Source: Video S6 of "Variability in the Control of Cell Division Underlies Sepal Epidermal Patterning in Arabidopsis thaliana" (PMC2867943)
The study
The sepal is the outermost, green, leaf-like floral organ, and its outer epidermis contains cells of very different sizes, from giant to small. The authors combine live imaging of developing sepals, image analysis and computational modelling to ask how cell division, endoreduplication (DNA replication without division) and growth relate to this cell size pattern.

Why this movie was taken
It is part of the basic description of wild type growth used to build the model. A developing wild type lateral sepal was imaged on a living plant by confocal microscopy every 6 h for 54 h (10 frames, single panel; no clock or scale bar printed). Frames are volume renderings. Two epidermal markers are both shown in gold: nuclei (pATML1::H2B-mYFP) and plasma membranes (pATML1::mCitrine-RCI2A). White outlines, drawn by the authors, mark the daughters of divisions that occurred since the previous frame, so the first frame has none. Other colours and unoutlined objects are not explained.

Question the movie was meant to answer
Where in the sepal epidermis do cells divide, and does this change over time?

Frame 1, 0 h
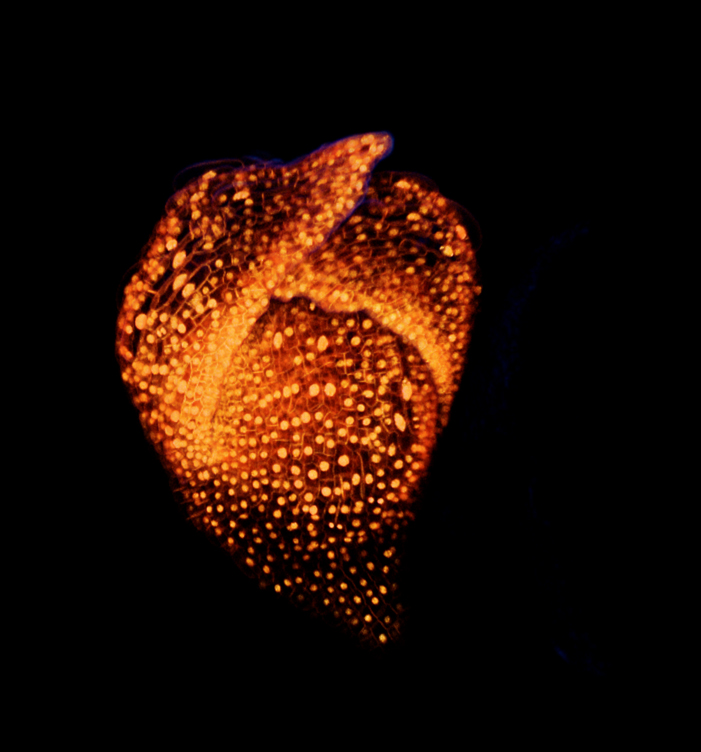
This is a young flower bud whose lateral sepal faces us, with neighbouring sepals arching over its sides and top and the flower stalk tapering below. Its outer epidermis is a single sheet in which cells grow while joined to their neighbours, so pattern depends on when each cell divides or stops. A cycling cell replicates its DNA, divides and stays small. A cell that endoreduplicates replicates DNA without dividing, and both nucleus and cell enlarge; from other work, sepal giant cells reach about 16C this way (PMC9931181). H2B-mYFP marks chromatin, so nuclear size is a rough guide to ploidy, while mCitrine-RCI2A marks the membranes, including those along new division walls. Imaging every 6 h can therefore place each division and show whether the dividing zone shifts.

The epidermis is already mixed. Most nuclei in the lateral sepal are small, round and closely packed, but a few larger, oval ones lie among them, especially along one flank, suggesting that some cells have probably begun endoreduplicating. A neighbouring sepal shows this more clearly, with big elongated nuclei among long cells. Small cells are dividing too: two pairs of compact, bright chromatin masses lie side by side in the lower half of the lateral sepal, and another pair in a neighbouring sepal, each probably one cell in late mitosis. With no earlier frame to compare, nothing is outlined and division rates cannot yet be read.

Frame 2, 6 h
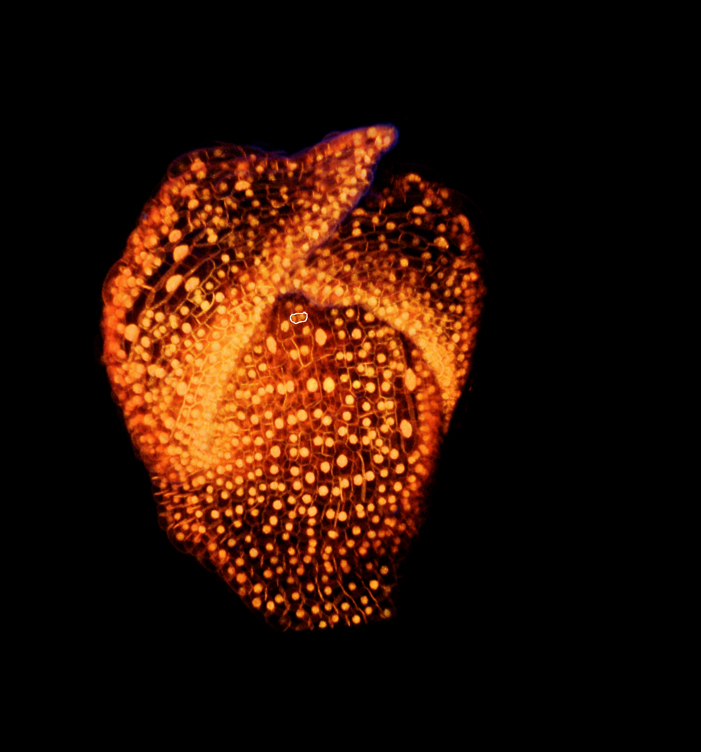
A small epidermal cell close to the lateral sepal's tip has completed a division. The outlined daughters lie side by side across the sepal, each with a small nucleus, so their new wall probably runs roughly tip to base and adds cells across the width. At least some tip cells are therefore still cycling. One scored division cannot define a dividing zone, although it suggests that few cells separated their chromosomes within these 6 h.

The pairs that were in late mitosis at 0 h, two in the lower half of this sepal and one in a neighbouring sepal, now have rounder interphase nuclei and carry no outline. Their chromosomes had already separated by the first frame, so they probably do not count as new divisions. Cells toward the base were thus cycling as well, and the single outline near the tip gives too narrow a picture of where the sepal divides.

The large oval nuclei near the tip, in the middle and along the flank can still be found as single nuclei, as can those of the neighbouring sepal's long cells. That fits endoreduplication, though 6 h of not dividing does not prove it.

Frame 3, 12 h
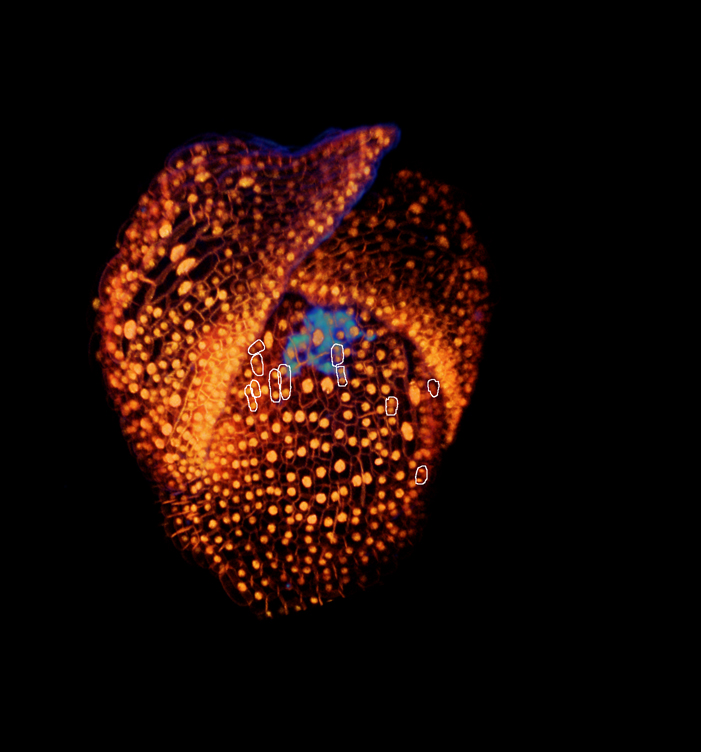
Division has picked up: about eleven cells have divided since 6 h, against one before, mostly along both flanks of the sepal's upper half, with two more just below the tip. Where both daughter nuclei are clear, they are usually stacked tip to base, so most new walls probably run across the sepal and add cells along its length, unlike the first division. Two neighbours, each with a single nucleus at 6 h, now each hold two smaller, well-separated nuclei, which suggests similar cell-cycle timing, perhaps because they are sisters.

The two larger nuclei beside them remain single, as do the big flank nuclei, so dividing and non-dividing cells lie side by side. That favours each cell deciding when to leave mitosis over a whole region stopping together. Only one division, far out on the flank, is marked below mid-sepal, despite the many small nuclei there. Two cells in that lower half were in late mitosis at 0 h, so the region is probably between mitoses, not arrested. The unexplained patch of signal near the tip may hide some divisions there.

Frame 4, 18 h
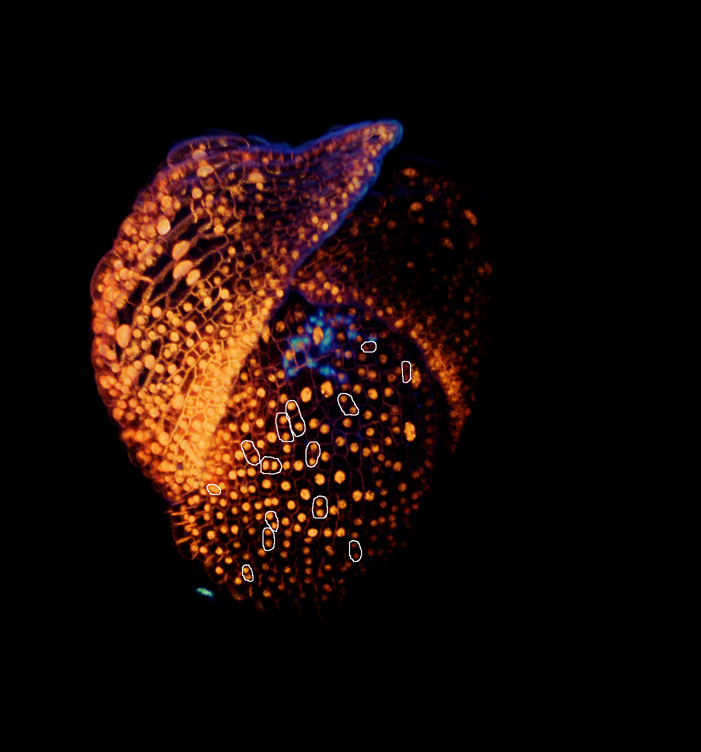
Division has spread toward the base: about fourteen cells have divided since 12 h, and most of the daughter pairs lie in the middle and lower half, where only one was marked before. The small-nucleus cells there were therefore still cycling and between mitoses. Two divisions near the tip-side flank show that the upper sepal has not shut down, so this is a change in emphasis, not yet a clear arrest front.

Two adjacent cells below the large tip nuclei, each with one nucleus at 12 h, have both divided, while the next two nuclei in the same row stay single. This is again local similarity in timing without regional synchrony. Most pairs are stacked tip to base, but at least one lies side by side, adding width.

None of the daughters outlined at 12 h has clearly divided again, which fits a cycle longer than 6 h. The largest nuclei remain single, consistent with endoreduplication. The far flank is now dim, so divisions there could be missed.

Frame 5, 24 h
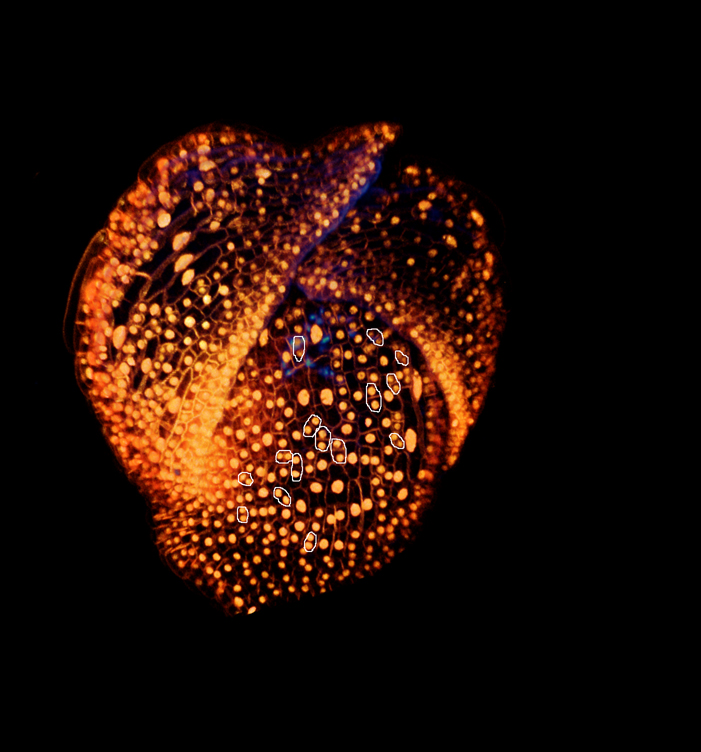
Division continues at about the same pace, with some fifteen cells dividing since 18 h, but it is not moving steadily toward the base. Pairs are again marked near the tip and along its flank, others cluster in mid-sepal, and only two lie in the lower third, against five at 18 h. The basal emphasis at 18 h therefore probably reflects which cells happened to reach mitosis then.

In the row below the large tip nuclei, the two cells still single at 18 h have now divided, as has the next one along. Their earlier singleness was a delay of hours, not exit from mitosis, so neighbours here have similar but unsynchronised cycles.

On the flank, a small cell has divided right beside a giant nucleus that stays single, again favouring cell-by-cell decisions to endoreduplicate. The larger mid-sepal nuclei also remain undivided; the brighter signal makes their apparent enlargement unsafe evidence of rising ploidy.

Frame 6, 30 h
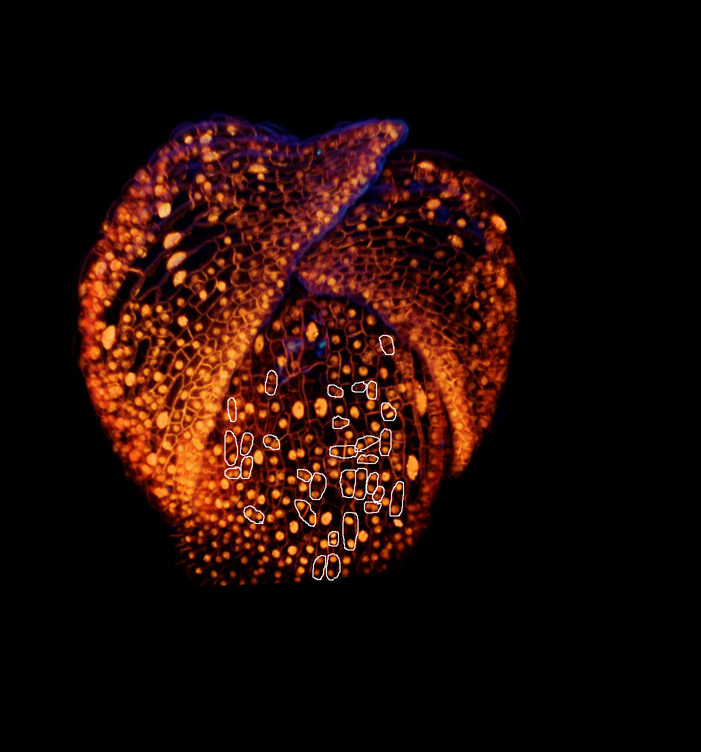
Mitosis has roughly doubled: about thirty cells have divided since 24 h, compared with some fifteen in the previous interval. Most lie on both sides of mid-sepal, with two neighbours near the visible base and fewer near the tip. The tip may be slowing, but a division along its flank argues against a sharp arrest front. The lowest cells are poorly seen. Division orientation is mixed, so new cells add both length and width.

Two moderately large mid-sepal nuclei have probably divided, each giving two smaller nuclei, with a clear new wall in one case, while an enlarged neighbour of each stays single. Moderate enlargement can thus simply mean G2, or rarely an endoreduplicating cell that returns to division, as the authors report in another sepal of this study. The giant flank nuclei and the large pair near the tip remain single, still consistent with endoreduplication.

Recognisable nuclei have moved apart more lengthwise (about 15%) than across (about 5%), suggesting elongation accompanies division, although a changed tilt or nuclear movement could contribute.

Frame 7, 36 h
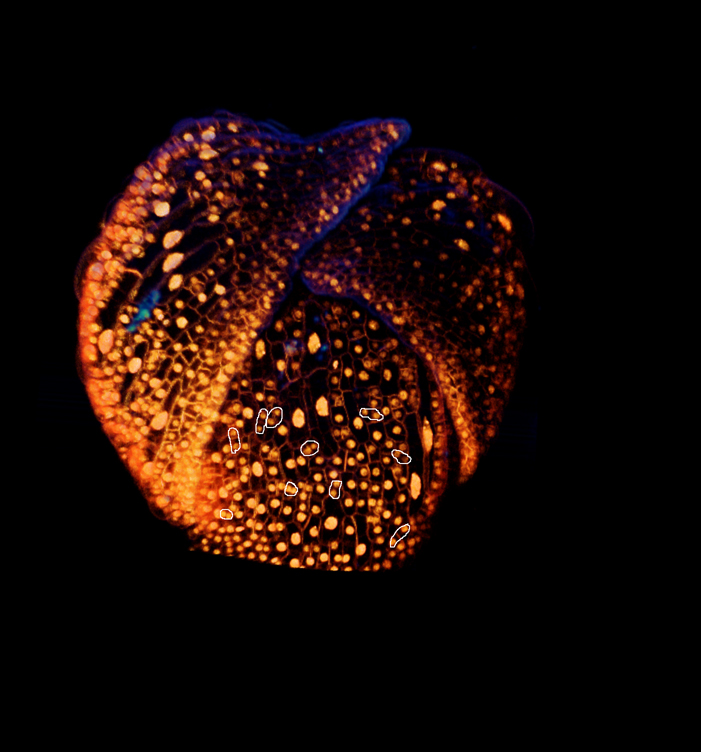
Mitosis has dropped sharply: about ten cells have divided since 30 h, against some thirty before. Since so many cells had just divided, much of the population is probably in G1 or S phase; some may instead be leaving the mitotic cycle. No daughters outlined at 30 h have clearly divided again, fitting a cycle longer than 6 h. The ten divisions are scattered from mid-sepal to the lower flank, among many non-dividing neighbours. None is marked in the upper part, but one small cell there, between the tip and the large pair of nuclei, now holds a compact, bright rod of chromatin, probably a metaphase plate. Its nucleus was round and dimmer at 30 h, so the upper sepal is slow, not arrested.

The large pair above mid-sepal and the giant flank nuclei remain single. The upper flank nucleus has become spindle-shaped and has shifted toward the base more than the cells around it, so it has probably moved within its long giant cell, perhaps drawn by the cytoskeleton. Nuclear position and outline are therefore poor guides to growth or ploidy in these cells.

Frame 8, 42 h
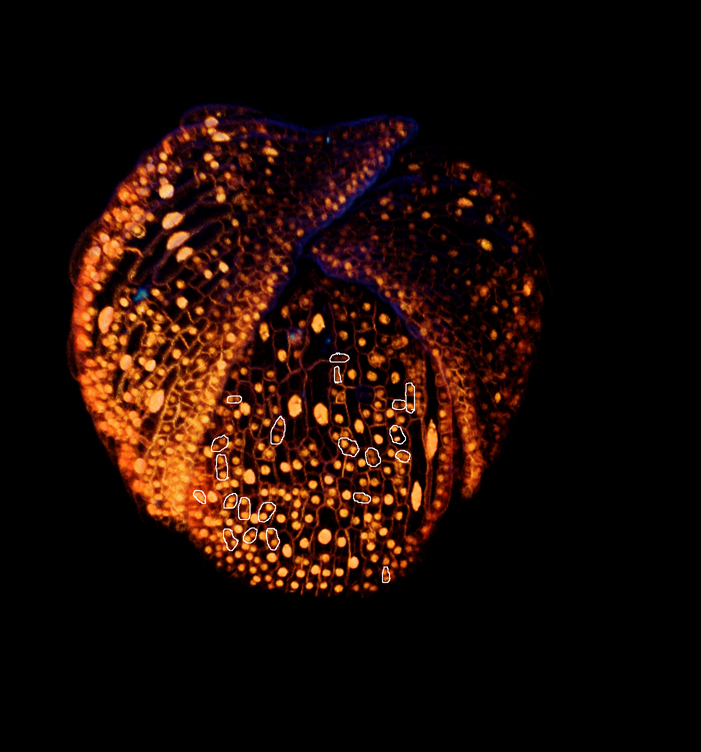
Mitosis has rebounded: about twenty cells have divided since 36 h, twice the previous interval. The lull was therefore no lasting exit from the cycle, and many cells were probably in G1, S or G2. About eight divisions cluster along the lower part of one flank, while others are scattered through mid-sepal and toward the opposite flank. Pairs are stacked, oblique or side by side, so division still adds both length and width.

Two small cells one above the other, between the tip and the large pair of nuclei, have also divided, one of them the cell whose chromatin was condensed at 36 h. Upper-sepal division is now confined to small cells like these, with very small daughters, while the larger cells around them stay single; the extreme tip again has no marked division.

Beside the large pair, a smaller cell has divided while both large nuclei stay single, consistent with endoreduplication. These two have shifted lengthwise in opposite directions, probably by moving inside their long cells. Recognisable nuclei have spread mainly tip to base, suggesting continued elongation, though tilt or nuclear movement may contribute.

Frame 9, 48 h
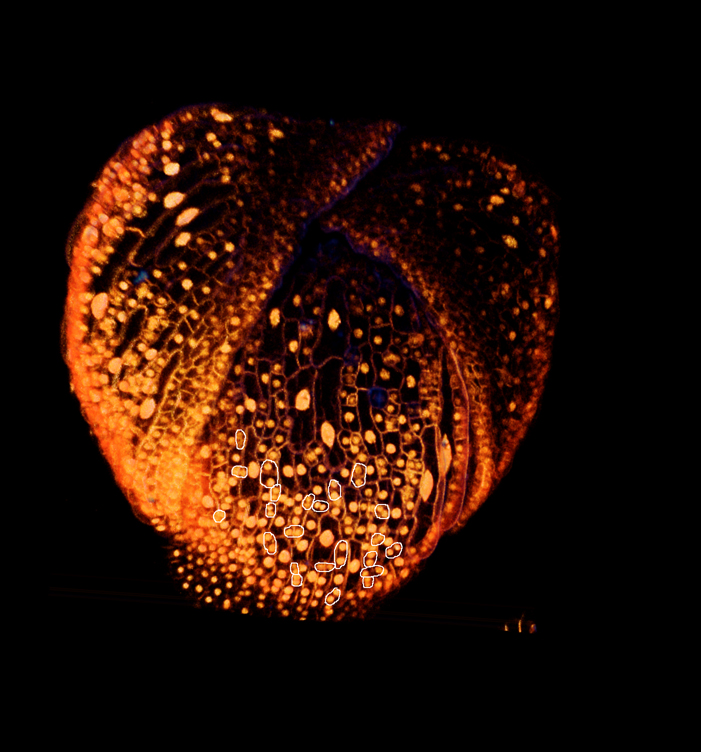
Division continues at a similar or slightly higher rate, with about 23 cells dividing since 42 h, but it is now confined to the lower half of the sepal. No division is marked above the level of the large pair of nuclei, although most cells there are still clearly visible. At 36 h the upper sepal had no marked division either, but it held a cell in mitosis and few cells divided anywhere; now it is quiet while the base is busy. This is the best evidence yet that cells stop dividing from the tip downward, though a later division could still break it.

The cluster of divisions has switched flanks: neighbouring cells have divided low on the side opposite the 42 h group, again showing local similarity in timing. Just beside the large round basal nucleus, which stays single, a cell has probably divided, so different fates still mix within the dividing zone.

The large pair have moved further apart lengthwise and the two giant flank nuclei closer together, unlike their surroundings, supporting movement inside long cells.

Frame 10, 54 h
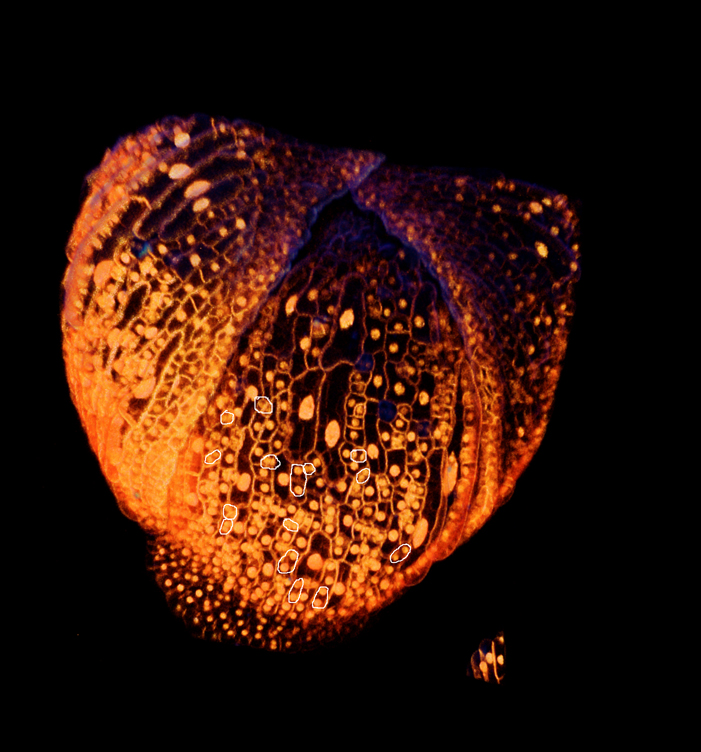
Division has slowed again but not stopped: about fifteen cells have divided since 48 h, against 23. They run from the level of the large pair of nuclei to the visible base, and the sepal above that pair is silent for a second interval. This supports cells stopping division from the tip downward, with a ragged boundary: two divisions level with the large pair lie higher than any at 48 h. The low-flank cluster of 48 h is almost quiet.

Several of the higher divisions are of a distinct kind. Compact cells born by side-by-side, oblique or stacked divisions at 30 or 36 h, and single since, have now divided again; one level with the large pair has become a rounded cell with a wall across it, and another holds two side-by-side nuclei. They look like guard mother cells forming guard-cell pairs, which elsewhere arise by one symmetric division (PMC4036514), though no pore or lineage marker confirms it. So part of the late division probably makes stomata, while pavement cells lower down still multiply.

In mid-sepal, one of two adjacent cells has split into stacked daughters while the other stays single, so timing remains cell by cell.

The large and giant nuclei remain single, consistent with endoreduplication. The large pair have drawn closer and the flank pair apart, reversing their earlier shifts, as mobile nuclei would. Other nuclei have spread mainly lengthwise, suggesting continued growth.

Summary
The sepal epidermis is one connected sheet in which cells grow together but leave the mitotic cycle at different times. Cells that keep dividing stay small. Cells that stop dividing early and keep replicating DNA become large, and large nuclei were already present at 0 h. Two lower cells were in late mitosis at 0 h. Marked divisions per 6 h were then about 1 by 6 h, 11 by 12 h, 14–15 by 18 and 24 h, a peak of 30 by 30 h, then 10, 20, 23 and 15. No daughters clearly divided again in the next interval, but at least four compact cells born at 30 or 36 h divided again by 54 h, giving cycles of very roughly 18–24 h there. Divisions of mixed orientation added cells along both length and width, while the distance from the tip nuclei to the large basal nucleus about doubled and side-to-side spacing grew by less than a quarter, suggesting mainly lengthwise growth, with tilt and nuclear movement uncorrected. The giant flank nuclei and the large pair below the tip stayed single for all 54 h. The large pair grew about 2.6-fold in projected area while typical nuclei changed little, as expected of endoreduplicating cells, although ploidy was not measured. Two moderately large nuclei probably divided by 30 h, so size alone does not show exit from mitosis.

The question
The movie answers this partly. Small cells divide in many parts of the sepal, interspersed with large non-dividing cells, and the dividing region changes over time. At 0 h two lower cells were in mitosis; at 12 h most marked divisions were in the upper half; at 18–30 h they occurred from near the tip to the lower half. By 42 h only two, both in small cells, remained well above the large pair, and at 48 and 54 h the sepal above that pair had none while the lower part stayed active. This supports tip-first cessation with a ragged boundary, as reported for other wild type sepals, where division moves from the distal half toward the base (PMC10680605). Some of the last divisions near the boundary probably make stomata and so say little about when pavement cells stop. The case is not conclusive: 36 h looked quiet above although a cell there was in mitosis, later divisions are unseen, and the extreme base, far flank and tip were poorly visible at times.

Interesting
1. Nuclei probably move inside giant cells. The large pair separated and then drew closer, and the flank pair did the opposite, unlike their surroundings. Confidence is moderate, since tilt contributes. Imaging every few minutes with fixed wall landmarks, with and without actin disruption, would test this.

2. Neighbouring cells often divide in the same or successive intervals, as in the rows at 18–24 h and the low-flank clusters at 42 and 48 h. Shared ancestry or a local growth cue could explain this. The clustering is fairly clear, but the cause is unknown. Lineage tracing with a cell-cycle-phase reporter, compared against randomised division times, would separate sisters from unrelated neighbours.

3. Some late divisions look stomatal. Compact cells born at 30–36 h waited 18–24 h and then divided again, at least one into a rounded pair with a wall across it, like guard mother cells forming guard cells. Confidence is moderate: the sequence is visible, but no pore forms and small pavement cells could do the same. Stomatal-lineage reporters such as SPEECHLESS or MUTE, and longer imaging to see whether pores open, would decide.

